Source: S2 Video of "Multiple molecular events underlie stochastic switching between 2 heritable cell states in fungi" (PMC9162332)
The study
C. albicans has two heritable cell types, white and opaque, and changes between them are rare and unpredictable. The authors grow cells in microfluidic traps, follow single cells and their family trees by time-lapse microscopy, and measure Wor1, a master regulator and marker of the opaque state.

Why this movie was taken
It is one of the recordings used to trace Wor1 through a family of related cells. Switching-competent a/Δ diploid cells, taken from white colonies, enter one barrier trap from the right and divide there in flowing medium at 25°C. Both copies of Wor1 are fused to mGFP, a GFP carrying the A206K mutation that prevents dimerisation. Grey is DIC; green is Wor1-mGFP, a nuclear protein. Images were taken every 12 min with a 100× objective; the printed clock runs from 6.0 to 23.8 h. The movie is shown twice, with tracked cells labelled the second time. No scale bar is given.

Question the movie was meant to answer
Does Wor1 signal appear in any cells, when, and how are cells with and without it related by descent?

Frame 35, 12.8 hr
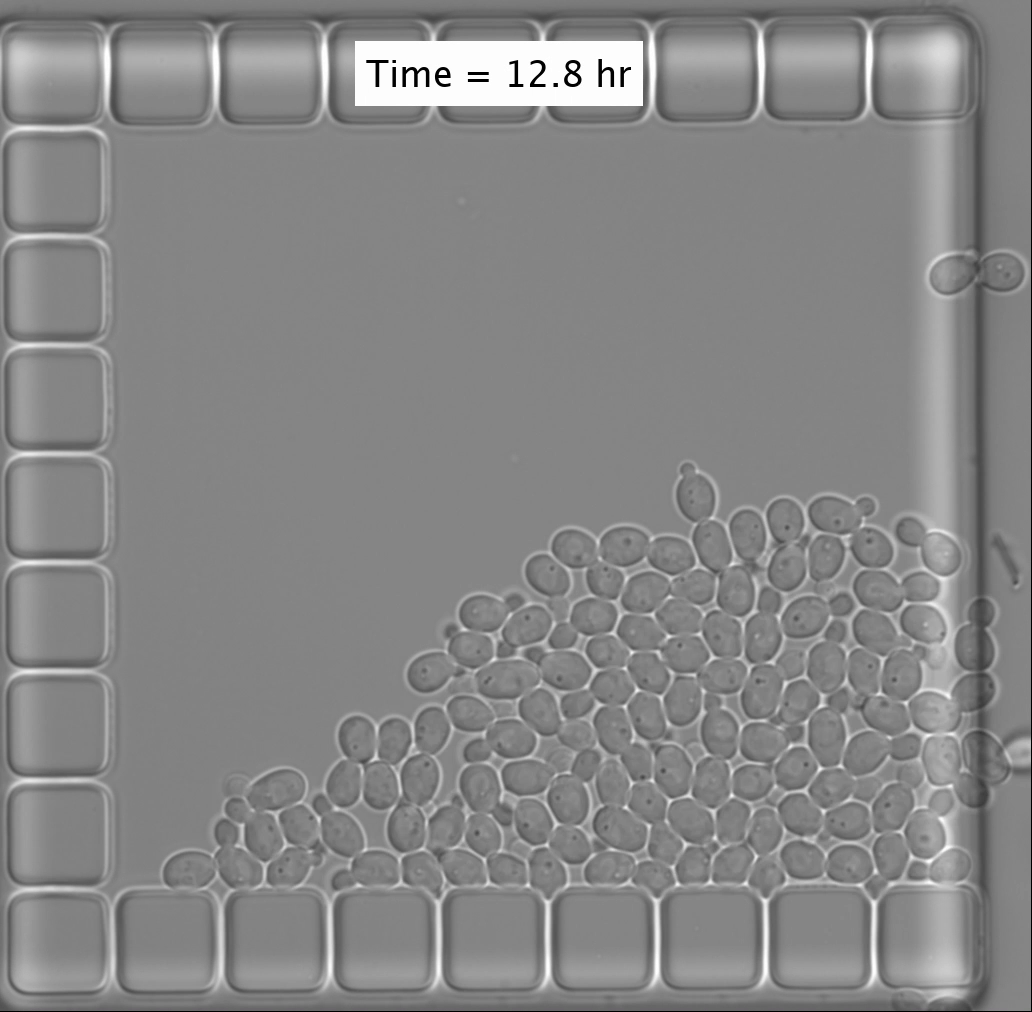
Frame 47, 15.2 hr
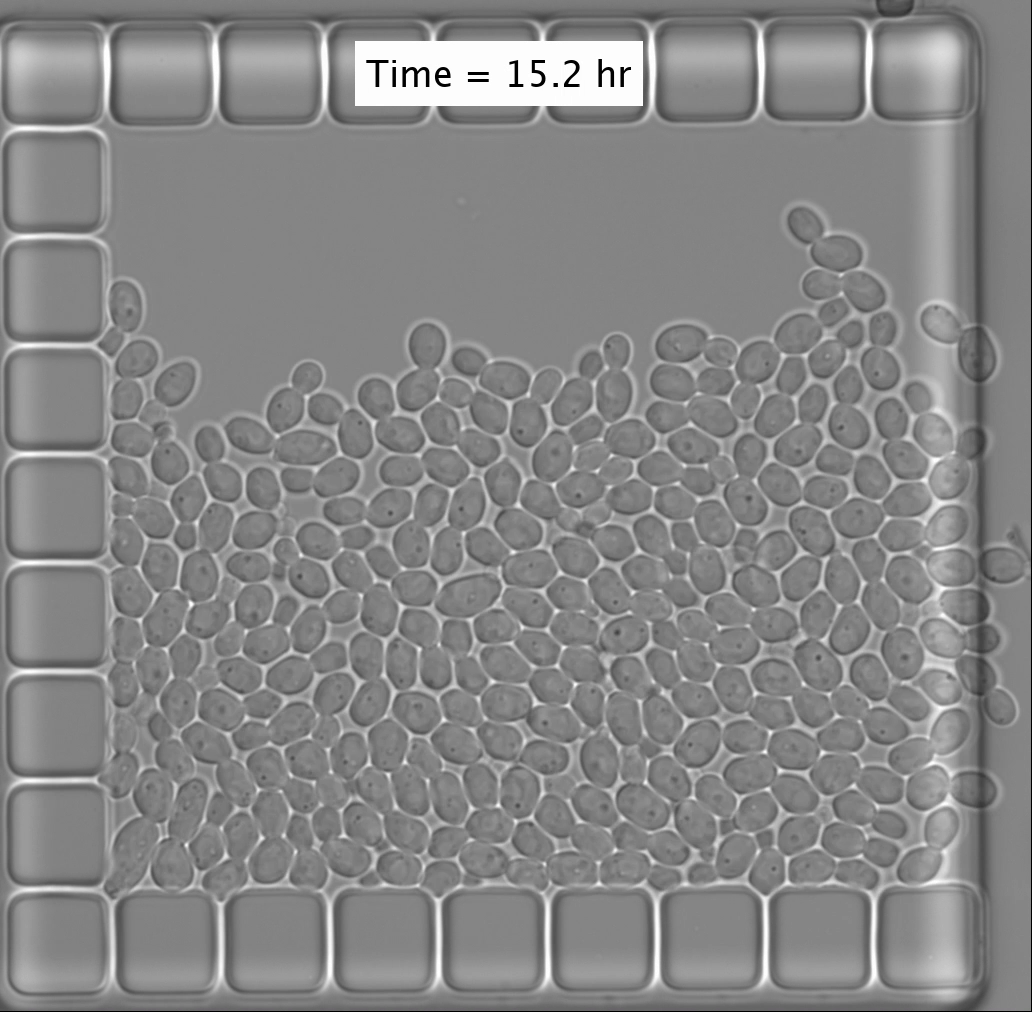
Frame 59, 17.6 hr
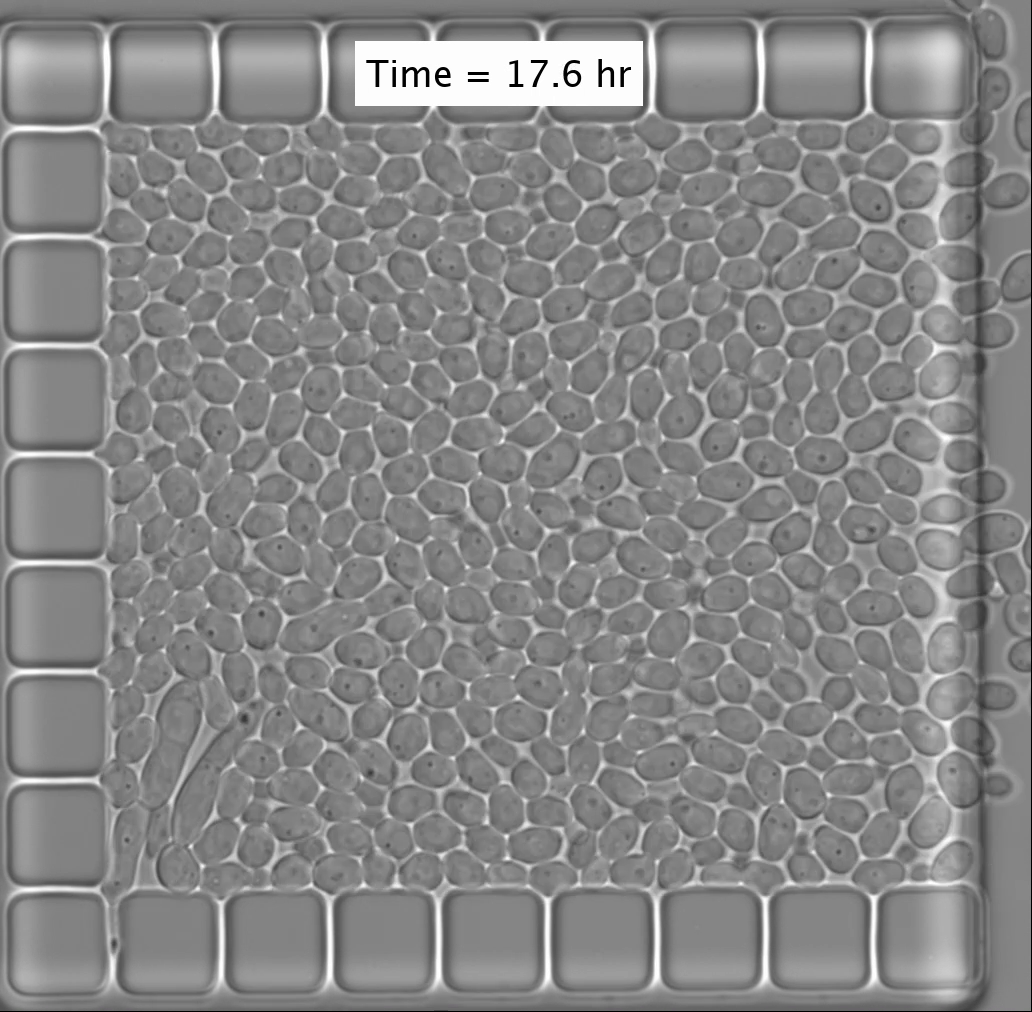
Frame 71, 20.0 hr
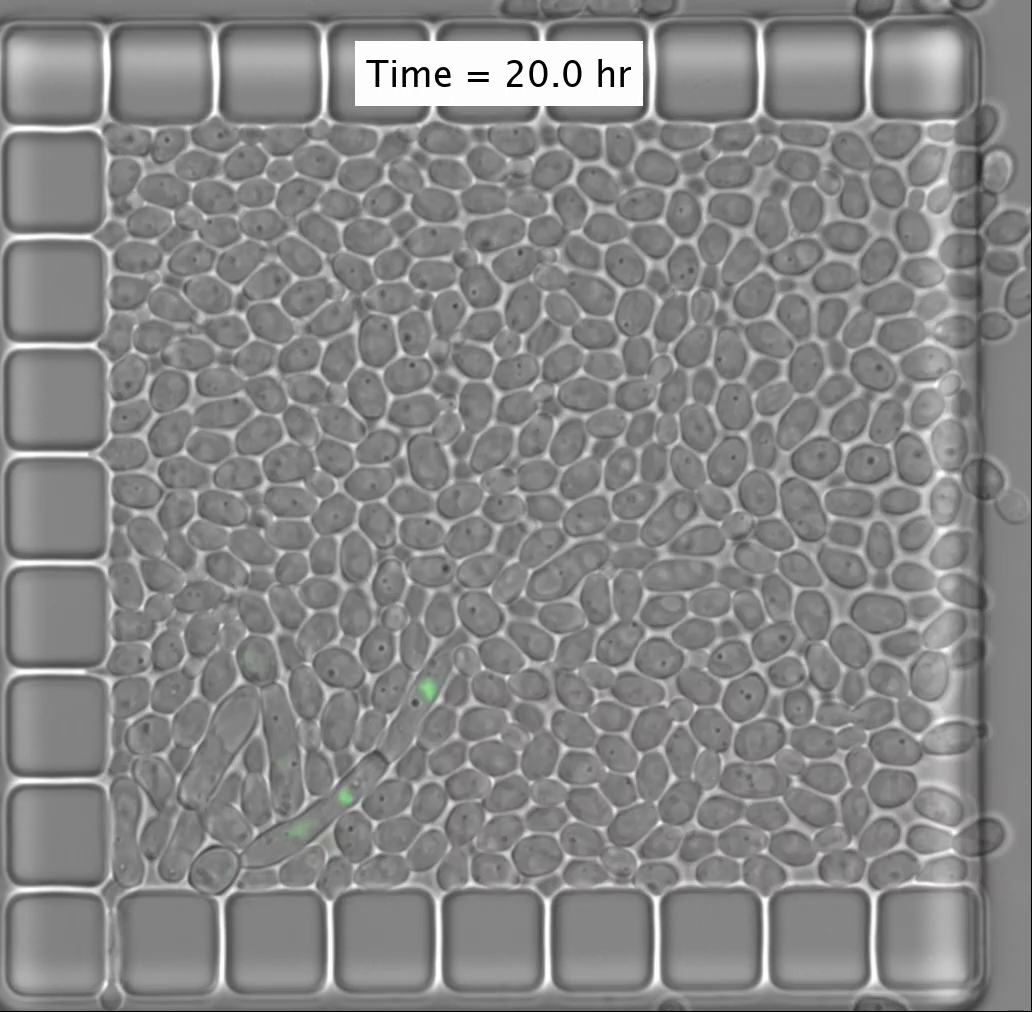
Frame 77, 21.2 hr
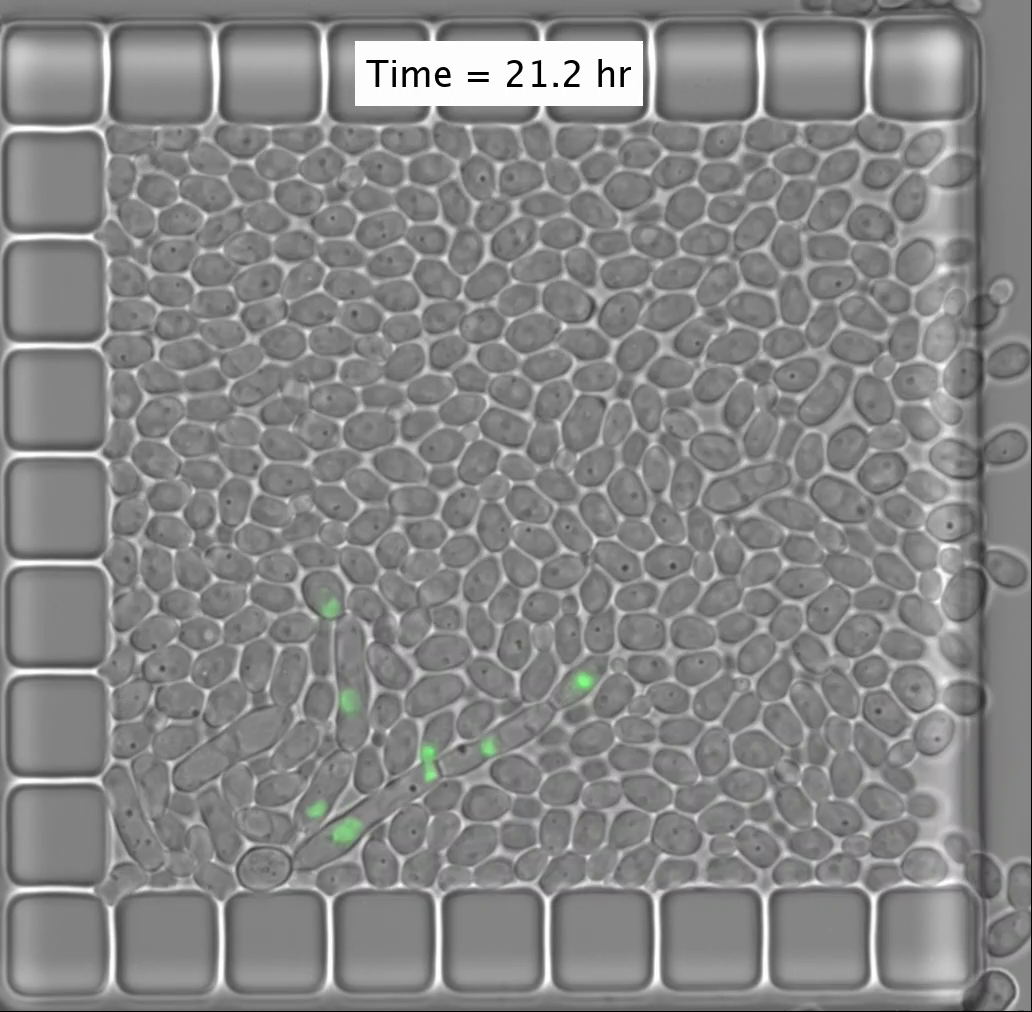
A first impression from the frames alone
Clustered but incomplete Wor1 onset: three relatives turn on within about 2 h, none by visible inheritance. Seen: 2.1.1 becomes detectable at about 18.0 h, 2.3 at about 18.8 h and cell 2 at about 19.8 h. No other lineage in a confluent trap of over 400 cells is clearly positive. The first two emerged as buds 4 h and 2 h before detection, and the oldest cell lights up last. Inference: if one heritable event primed all three, it must predate nuclear separation of 2 and 2.1. Since 2.1 emerged at 11.0 h, that is roughly 6 h, or several normal generations, before signal. That would be a long-lived sub-threshold state that some members complete and 2.2 does not. Shared corner conditions remain an alternative, though dark neighbours sit in the same place.

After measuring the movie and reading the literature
Related yeast cells switch state; paper reports it
Two branches of one small yeast family turn on the switch protein about an hour apart while a sister branch stays off, a pattern the source paper itself plots for this movie and explains as a hidden predisposing event followed by a second chance event.

Three tests cannot be run on this movie. The overlay is floored at zero, so no sub-threshold rise can be seen; there is no position-matched non-kin comparison; and no DNA marker shows the nuclei.

White Candida albicans cells divide for about twelve hours with no visible Wor1, then signal appears in one small family in the closed corner. Two spots appear in elongated cell 2.1.1 at 18.0 h, one in 2.3 at 18.8 h and one in cell 2 at 19.6 h. Sister 2.2 and its seven labelled daughters, in the same corner, stay dark to the end. Elsewhere there are only weak blobs, some in compression blocks. The clustered but incomplete pattern is real, in one pedigree.

The count of three uninherited onsets is probably wrong. In four of four frames from 18.8 to 19.4 h only 2.3 has signal, near the neck, and cell 2 reads zero. At 19.6 h there are two spots with equal peaks, one in each cell, and the 2.3 signal has dropped. The simplest inference is that the mother's nucleus lay in the bud, became visible there, divided, and sent one product home, a movement the paper shows in another cell. Against this, the two spots then differ in shape and brightness, and the floor could hide a dim nucleus. It also does not generalise: in two S1 pairs, mother and daughter light separately within about a frame.

Joining the 2.1.1 branch to the 2/2.3 branch still needs an earlier cause, since the nuclei of 2 and 2.1 parted roughly six hours before signal. A heritable predisposition followed by a second chance event fits. S1 Video, the one other movie, also shows a dark branch beside positive ones. Shared corner conditions are weakened by dark 2.2 but not excluded.

All this is in the source paper. Fig 3C and 3D plot this pedigree. The text cites this video for mother, first and third daughters switching and the second not; it finds that 168 traps fit Poisson only if mixed-fate pedigrees count as one event (p = 0.986 against 0.0034), and concludes that there are two steps. Seven such pedigrees are drawn. The Discussion offers a short-lived heritable burst of WOR1 transcription, while Fig E shows no raised level in non-switching cells.

What is left is a small correction for one mother-daughter pair, by a nuclear movement the authors already describe. The interest is low.

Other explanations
1) Three independent onsets. For: different first-detection times; the two spots differ after 19.6 h; two S1 pairs light separately; the display floor could hide a dim nucleus in cell 2. Against: cell 2 is 0 in 4 of 4 frames while 2.3 is positive, then signal lies on both sides of the neck as 2.3 drops, matching the nuclear return in Fig C panel A. About 0.1 for 2 and 2.3 as separate onsets.
2) Shared corner conditions. For: all members sit in the closed corner and several elongate first. Against: 2.2 and its 7 labelled daughters are dark in the same corner; in S1 positives are spread through the trap. Not excluded by this movie. About 0.15.
3) Mother-daughter synchrony alone. For: explains 2 with 2.3, and 2.1.1 with 2.1.1.1. Against: does not join the two branches. About 0.05.
4) Display artefact. For: floor and compression blobs. Against: signals persist, grow past 100 units and are inherited. Under 0.02.

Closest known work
Nearest, opened: PMC9162332 (source), with the same movie, pedigree and two-step reading. Left as new: only that the first visible signal of 2 and 2.3 in this one pair looks like one nucleus.
PMC4767323 (opened): C. albicans hyphae; none of 42 nuclear divisions crossed the septal plane and sister nuclei migrated afterwards. Same kind of nuclear movement; serum-induced hyphae at 37 °C, no Wor1.
PMC6043612 (opened): blood stem-cell genealogies; decisions placed generations before marker onset. Same logic, other organism.
PMC8546583 (opening only): WOR1 promoter and opaque commitment in induced populations; no pedigrees.
The source describes an S. cerevisiae GAL study (ref 56) with correlated activation separated by non-activating cells; I did not open it.

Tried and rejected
Searched for other clearly positive lineages: only weak blobs, some in compression blocks. Tested cell 2 as an independent late onset: disfavoured by the neck-crossing split, not excluded. Tested nuclear return as a general cause of paired onset in S1: not seen in the 2 readable pairs, so that wider claim is dropped. Late green in 2.1: faint and patchy, not counted. Sub-threshold rise: cannot be tested with the floored overlay.

